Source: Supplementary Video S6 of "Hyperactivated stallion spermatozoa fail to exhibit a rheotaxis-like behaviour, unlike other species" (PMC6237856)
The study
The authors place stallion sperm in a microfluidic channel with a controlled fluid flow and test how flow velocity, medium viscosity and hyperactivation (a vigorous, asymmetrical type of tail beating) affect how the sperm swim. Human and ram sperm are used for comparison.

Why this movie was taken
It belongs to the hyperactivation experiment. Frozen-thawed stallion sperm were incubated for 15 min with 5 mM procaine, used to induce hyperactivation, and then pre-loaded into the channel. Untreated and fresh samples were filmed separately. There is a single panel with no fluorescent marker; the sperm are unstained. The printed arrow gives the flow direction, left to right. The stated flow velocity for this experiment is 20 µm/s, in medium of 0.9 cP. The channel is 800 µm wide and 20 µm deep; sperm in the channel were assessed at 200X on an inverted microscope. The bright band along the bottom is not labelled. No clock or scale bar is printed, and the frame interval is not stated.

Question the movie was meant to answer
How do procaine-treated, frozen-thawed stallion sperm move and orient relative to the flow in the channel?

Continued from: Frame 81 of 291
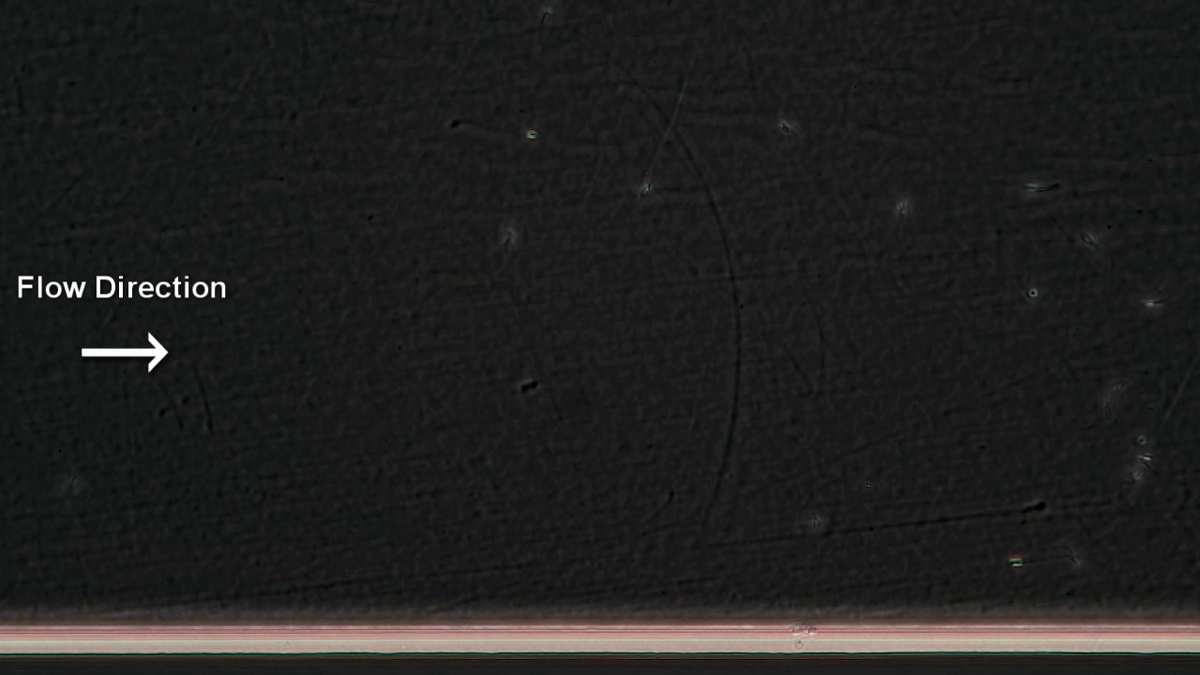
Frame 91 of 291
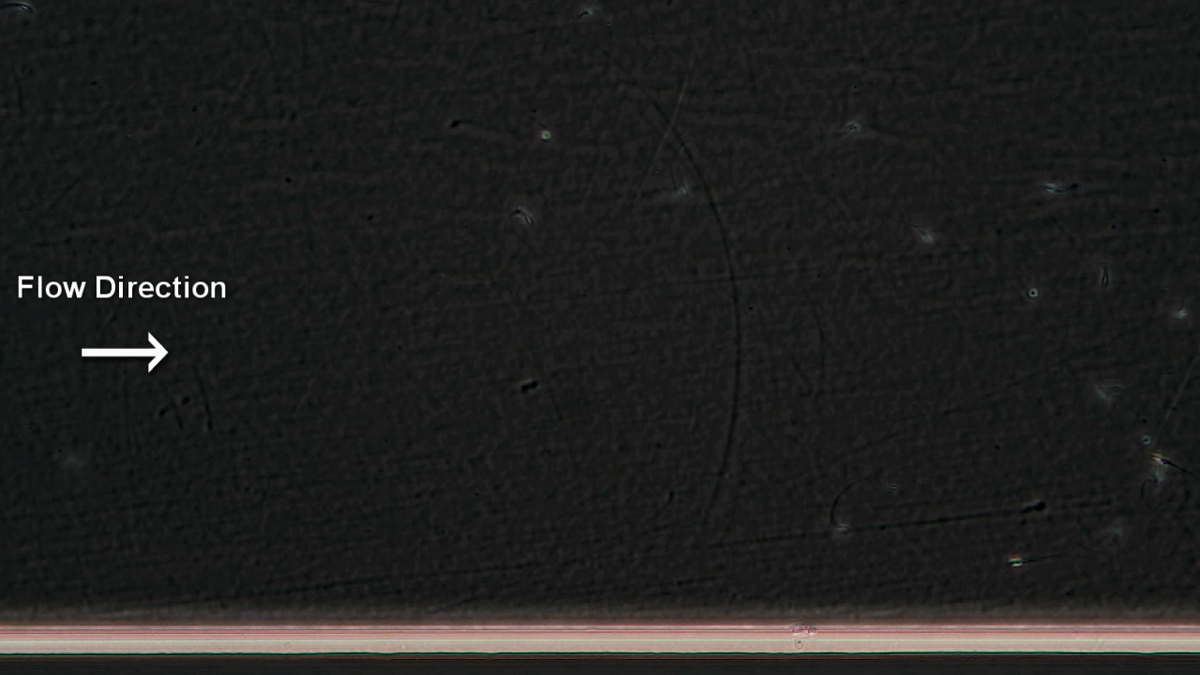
The sperm still bend deeply without converting it into upstream travel, and one now swims with the current. In the downstream half of the field, a sperm straightens into an oblique rod with its bright head downstream and toward the side wall, tail behind, then turns compact; it ends downstream and closer to the wall.

The sperm nearer the wall gives the clearest sign of repeated asymmetry: with its head toward the side wall, its tail sweeps into a long arc, shortens or straightens, then arcs again on the same side. Active one-sided bending fits better than a fixed bend, though rolling could contribute. It drifts about as far as a nearby small ring, but depth may differ.

Just past the fixed ring, the counterclockwise circler resists the drift while moving wallward, then slips downstream as it turns across the flow, another third of a lap. A faint upstream cell moves almost straight away from the wall, the upstream side of a wide clockwise turn. Conversely, one sperm beside the drifting ring trails its tail downstream yet loses ground: facing upstream is not enough.

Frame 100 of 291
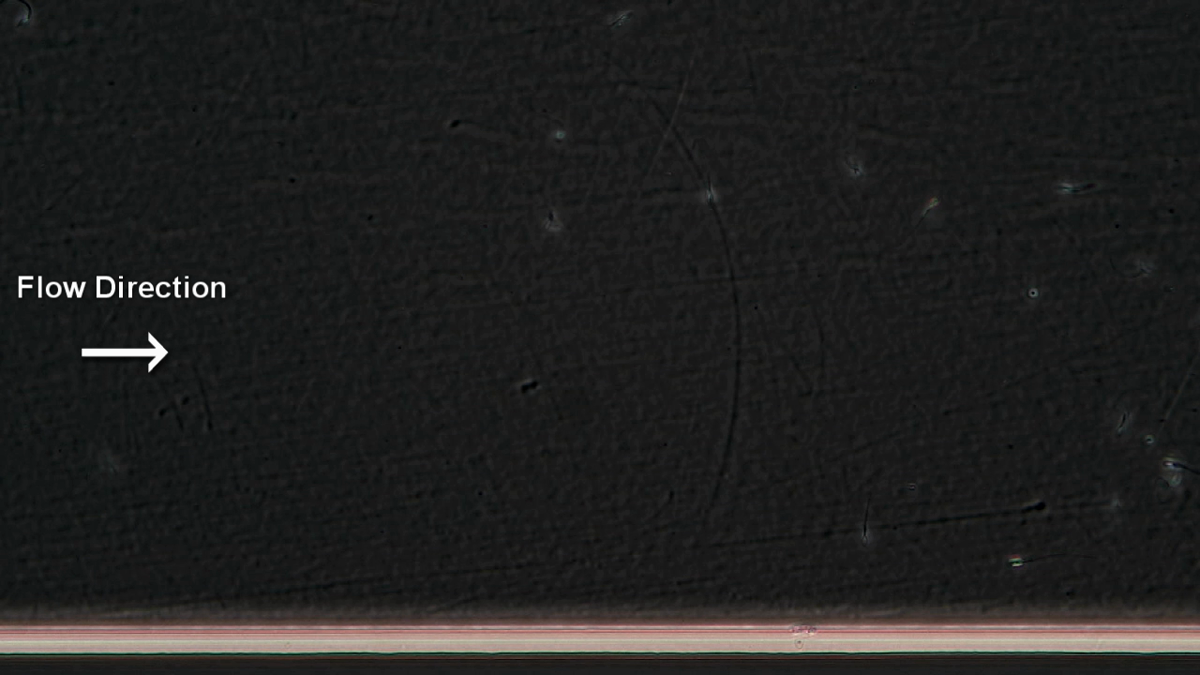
The sperm show several phases of circling at once: two hold their place along the flow while travelling across it in opposite directions. The one downstream of the fixed ring moves steadily toward the side wall, while another, close to the wall, moves steadily away from it. Both have been turning counterclockwise, so they are on opposite sides of similar loops and need no different sense of direction. Passive flow would not carry neighbours sideways in opposite directions, so both are self-propelled, with no shared heading. Meanwhile the circlers farther upstream, which turn clockwise, are swept along on their downstream legs. A third sperm accelerates away from the wall late on, as it changes from compact to an oblique rod with its bright head leading, more like a brief forward swim than tumbling.

The near-wall sperm tracked earlier cycles its tail from a long arc to nearly straight, to an arc on the same side, and straight again. No equal opposite bend appears, strengthening the case for active, asymmetrical beating, yet it still drifts. The aligned sperm trails its tail downstream but also drifts back. Upstream rheotaxis still lacks support.

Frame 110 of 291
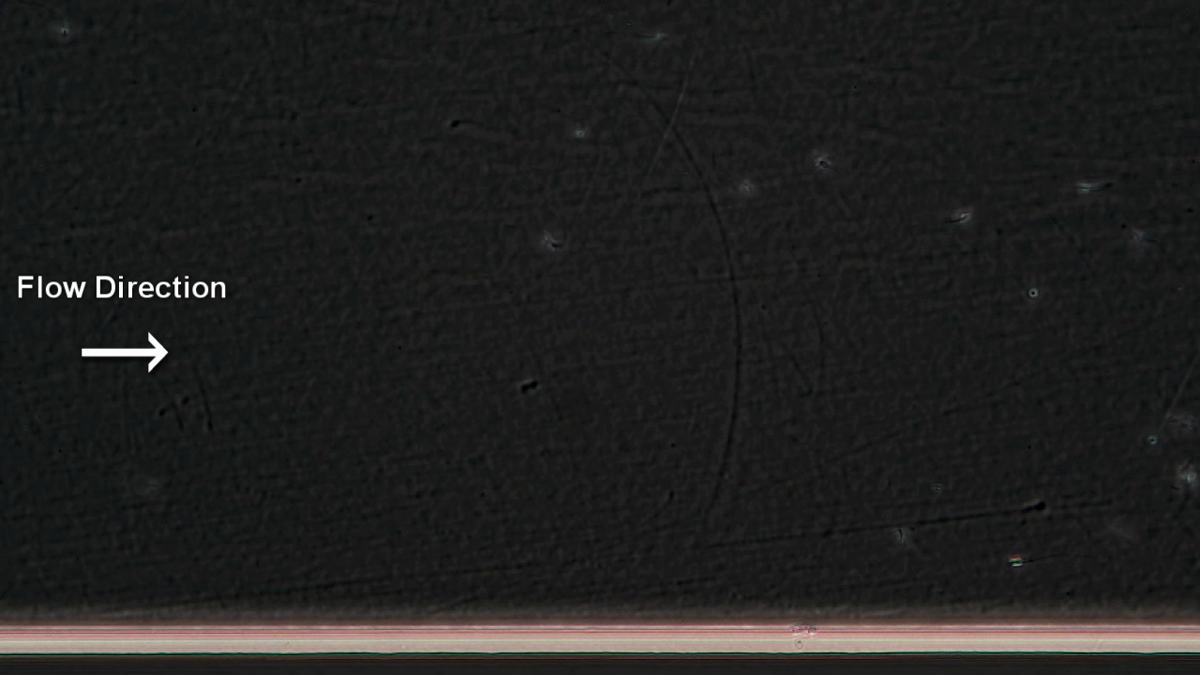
One sperm makes the clearest upstream gain in several intervals, while most others keep being carried down the channel. This cell, in the mid-channel group, is on the wallward, upstream leg of its fourth clockwise loop; its outline stays curled and compact, as expected if one-sided bending keeps turning it. The same cell has lost every earlier gain within a lap, so this is a phase of circling and not rheotaxis, though slow fluid near the floor or roof may help it.

Two others again hold against the drift while moving in opposite directions across it: one farther upstream heads toward the side wall, and a faint one just past the fixed ring heads away and edges upstream. The first circles clockwise and the second counterclockwise, so both are rounding the downstream side of their loops in mirror image. The sperm that had just darted away from the wall loses that burst, turning across the flow and then nearly along it as it slides downstream.

The near-wall sperm arcs its tail twice on the same side, yet drifts slightly farther than the small ring beside it. The aligned sperm still loses ground, though slowly.

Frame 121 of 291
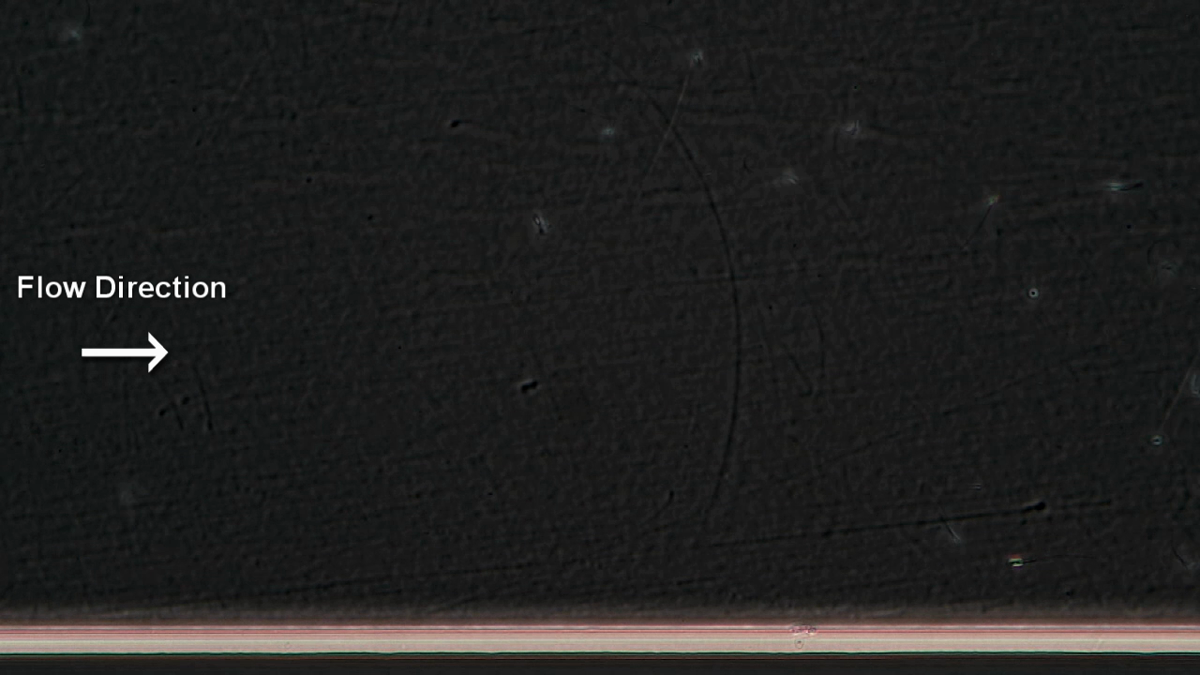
The sperm are still beating hard but mostly spend the effort on turning and sideways motion. The sperm just upstream of the fixed ring shows how briefly an orientation lasts. It straightens along the flow with its bright head downstream and tail behind, then curls to a faint arc and ring, and reopens as an oblique rod with its head away from the side wall, drifting downstream throughout. That is active turning or rolling, with no sign of upstream righting.

The near-wall sperm again throws its tail into the same-sided arc, with compact phases between, yet travels farther downstream than the small ring nearby, so this beat yields no clear upstream thrust at its depth. A looping sperm at the downstream edge largely holds its place while moving away from the wall.

Two sperm gain slight ground: a faint one farthest upstream, heading wallward, and one at the upstream edge of the mid-channel group, heading away from the wall. Both circle clockwise and are simply at successive points of the upstream side of their loops; the second is completing its third lap. Neither therefore shows a rheotactic heading. The aligned sperm keeps its pose and drifts.

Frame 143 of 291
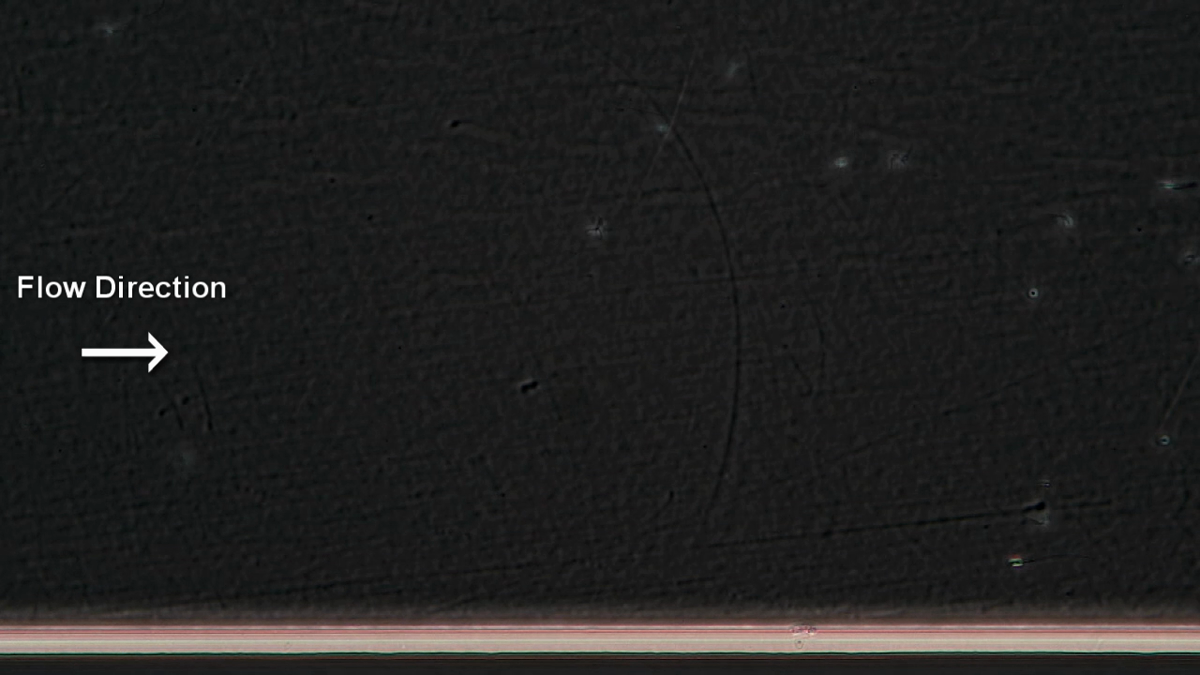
The sperm again lose the ground they gain, because the cells that advanced are circling. Both that had just edged upstream now round the far side of their clockwise loops, run downstream and reverse their sideways courses. The one at the edge of the mid-channel group first moves away from the side wall, then arcs back toward it, halfway through its fourth lap; the asymmetrical beat keeps turning it.

A sperm upstream of the fixed ring, by now past four laps in the same sense, throws out a wide tail arc, drifts, lies along the flow, then curls and edges back upstream while moving wallward. Its neighbour moves the opposite way across the stream while losing ground, so the two end almost side by side without a shared heading. The counterclockwise circlers have left downstream, carried faster than the clockwise ones.

Beside the fixed ring, another goes from oblique rod to compact blur to hook, drifting steadily throughout; turning gives it no evident upstream thrust. The near-wall sperm travels farthest and passes the stuck one, which stays put. The aligned sperm drifts steadily, its pose unchanged.

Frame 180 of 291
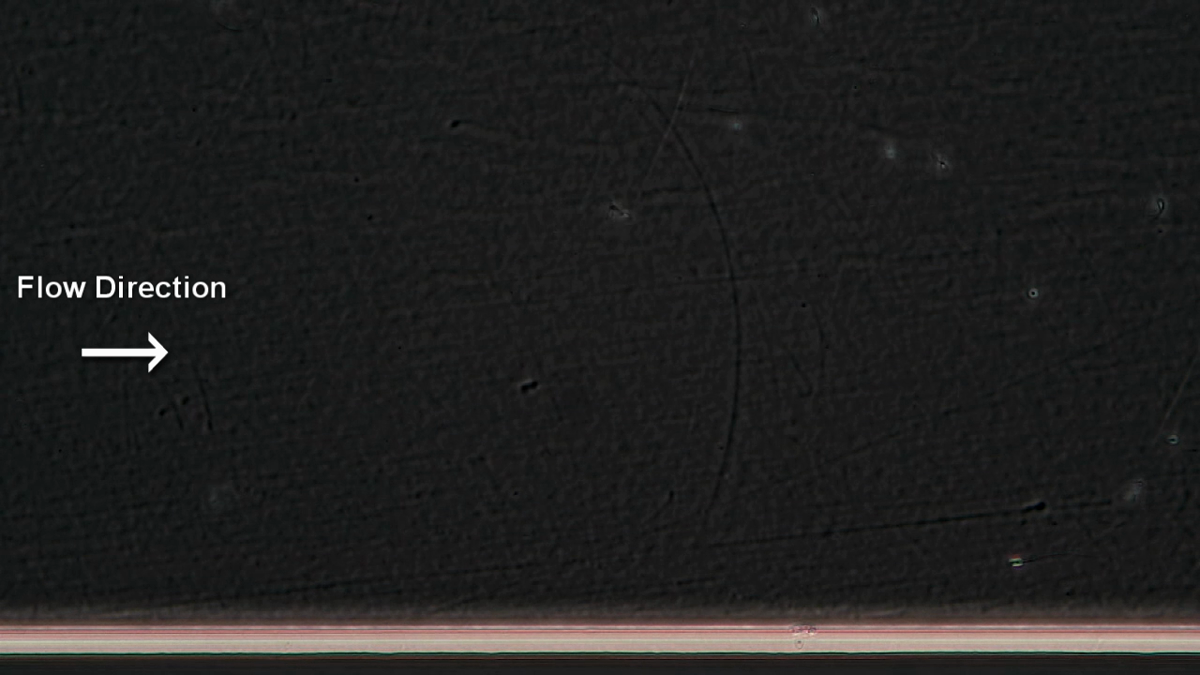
The remaining circlers keep lapping while the flow carries them, so their paths become drifting loops. In the downstream half, one sperm swims upstream to overlap a neighbour, turns away from the side wall, runs downstream, then curves back wallward, completing about its fifth lap; the neighbour drifts almost straight. A second repeats a milder turn: it angles away from the wall, straightens along the flow with its bright head downstream, slips ahead, then angles away again. The mid-channel cell completes most of a lap and a faint upstream one more than half, all in the same clockwise sense.

A persistently one-sided beat would do this. The shared sense is not a rule for the sample, because several cells that have already left turned counterclockwise. Beat chirality near one surface would give one sense, so the mixture probably means sperm at both floor and roof, or cells lying on opposite faces. In-plane shear is unlikely so far from the side wall in so shallow a channel. The upstream gains are the upstream arcs of loops, not rheotaxis. The long-tracked aligned sperm, by contrast, was carried out of view.

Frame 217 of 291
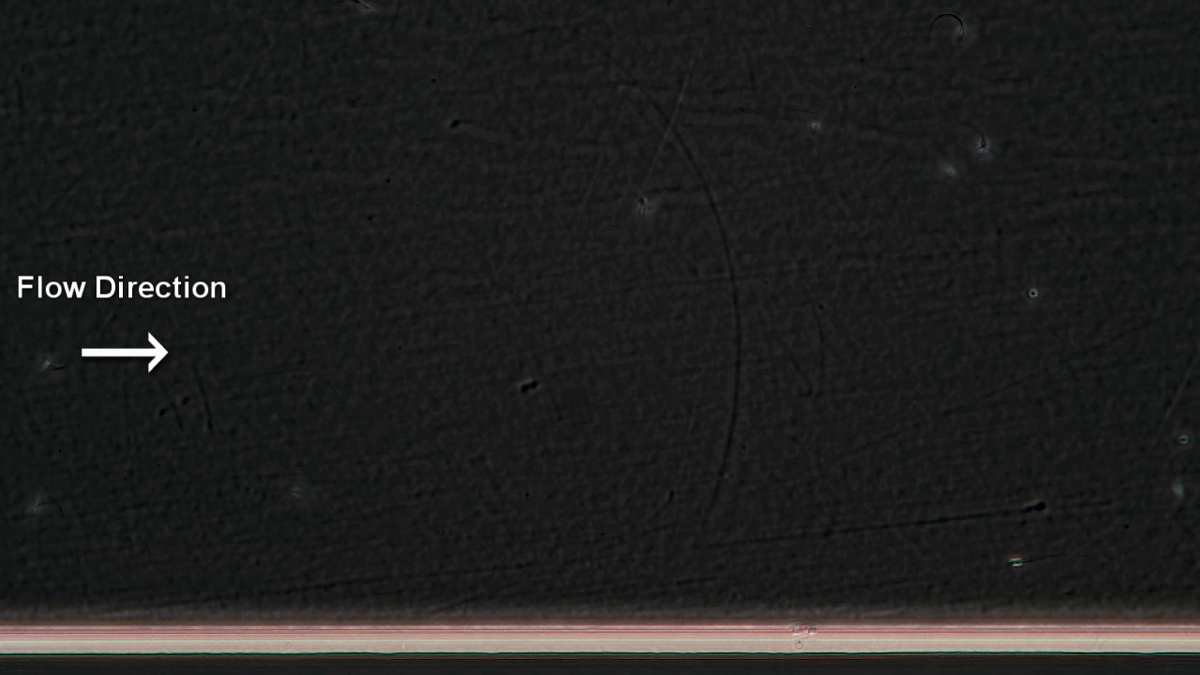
The circling sperm go round again, still at about one lap every 35 to 50 frames, so the asymmetry of their beat is steady over many laps. The mid-channel cell completes nearly a full lap: it moves toward the side wall, edges upstream, turns away from the wall, runs downstream and curves back wallward, ending only slightly downstream. Farther along, the looping sperm again crosses its steadily drifting neighbour, turns away from the wall, then runs ahead. The faint upstream sperm follows most of a lap in the same rotational sense, but is carried farther.

These laps fit a persistently asymmetrical beat. In pig sperm, procaine at this dose also induces asymmetrical, hyperactivated beating (PMC9019019), although no untreated comparison is shown here. Each upstream arc is followed by a downstream turn, so shear has probably not overcome the beat's own turning torque to hold an upstream heading. The cells' net drifts differ, perhaps with swimming depth. Sperm enter from upstream, while another leaves downstream.

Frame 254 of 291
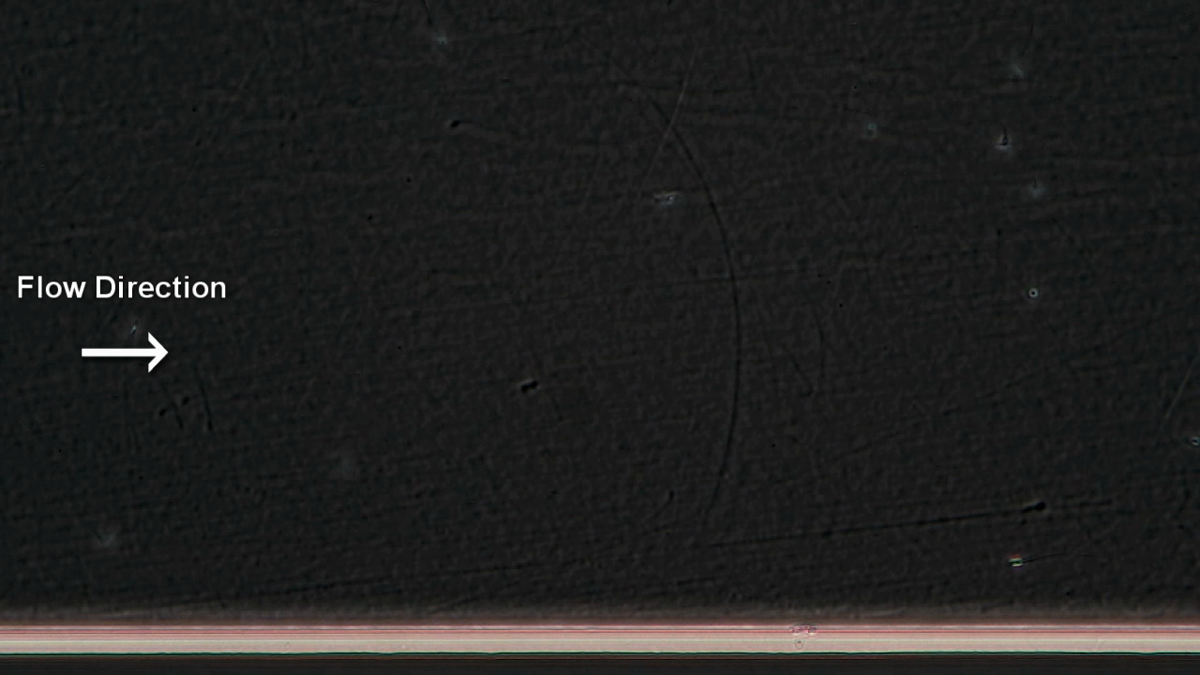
The two clearest circling sperm each complete about another lap, and their one-sided beat again converts upstream arcs into turns rather than sustained progress. The mid-channel cell curves wallward, edges upstream, turns away from the side wall, then runs downstream, ending along the flow after a transverse phase. The other crosses its drifting neighbour again while heading upstream and wallward, veers off the wall with its tail bent, then runs downstream and curves back. A faint upstream sperm makes a shallower arc in the same clockwise sense. A newcomer beside it curves the opposite way as it drifts, so both senses are present again. Another newcomer arrives facing upstream, tail trailing downstream, but is carried down and turns off that line.

Both circlers end only slightly downstream, whereas the straight-drifting neighbour, itself beating, travels about four times farther. Thrust should nearly cancel over a full lap, so this small net drift probably reflects slow flow near the floor or roof, where sperm often accumulate in other studies. A residual upstream bias remains possible, but neither cell holds an upstream heading.

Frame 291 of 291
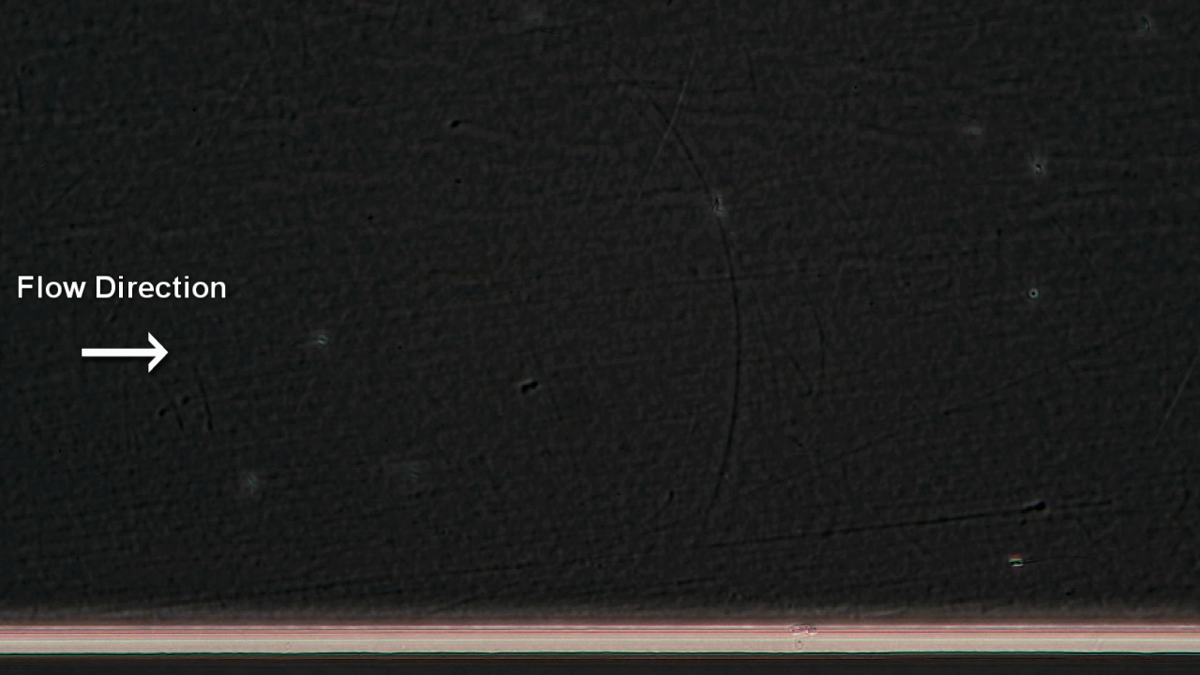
The procaine-treated sperm end the movie as they have swum throughout: some circle on a one-sided beat while the stream carries most others away. The mid-channel cell completes roughly another lap, its seventh, wallward, briefly upstream, off the wall, then downstream and wallward again. The downstream circler, near its eighth, goes upstream with its outline sharply bent, veers off the wall, runs downstream and turns back wallward. A faint upstream sperm stalls, then curves the same way, while its newer neighbour curves counterclockwise, away from the wall. Such repetition argues for a lasting flagellar asymmetry rather than tumbling.

Both clear circlers again finish only modestly downstream, while the straight-drifting neighbour leaves the field, having gone at least three times as far. The cell that had arrived facing upstream travels farther still and ends with its bright head leading downstream, a reversal of any upstream heading. Slow flow near a surface probably explains the circlers' small drift, though a small upstream bias cannot be excluded.

Overall, these sperm turn vigorously but show no sustained upstream rheotaxis. Whether procaine caused that needs the untreated sample.

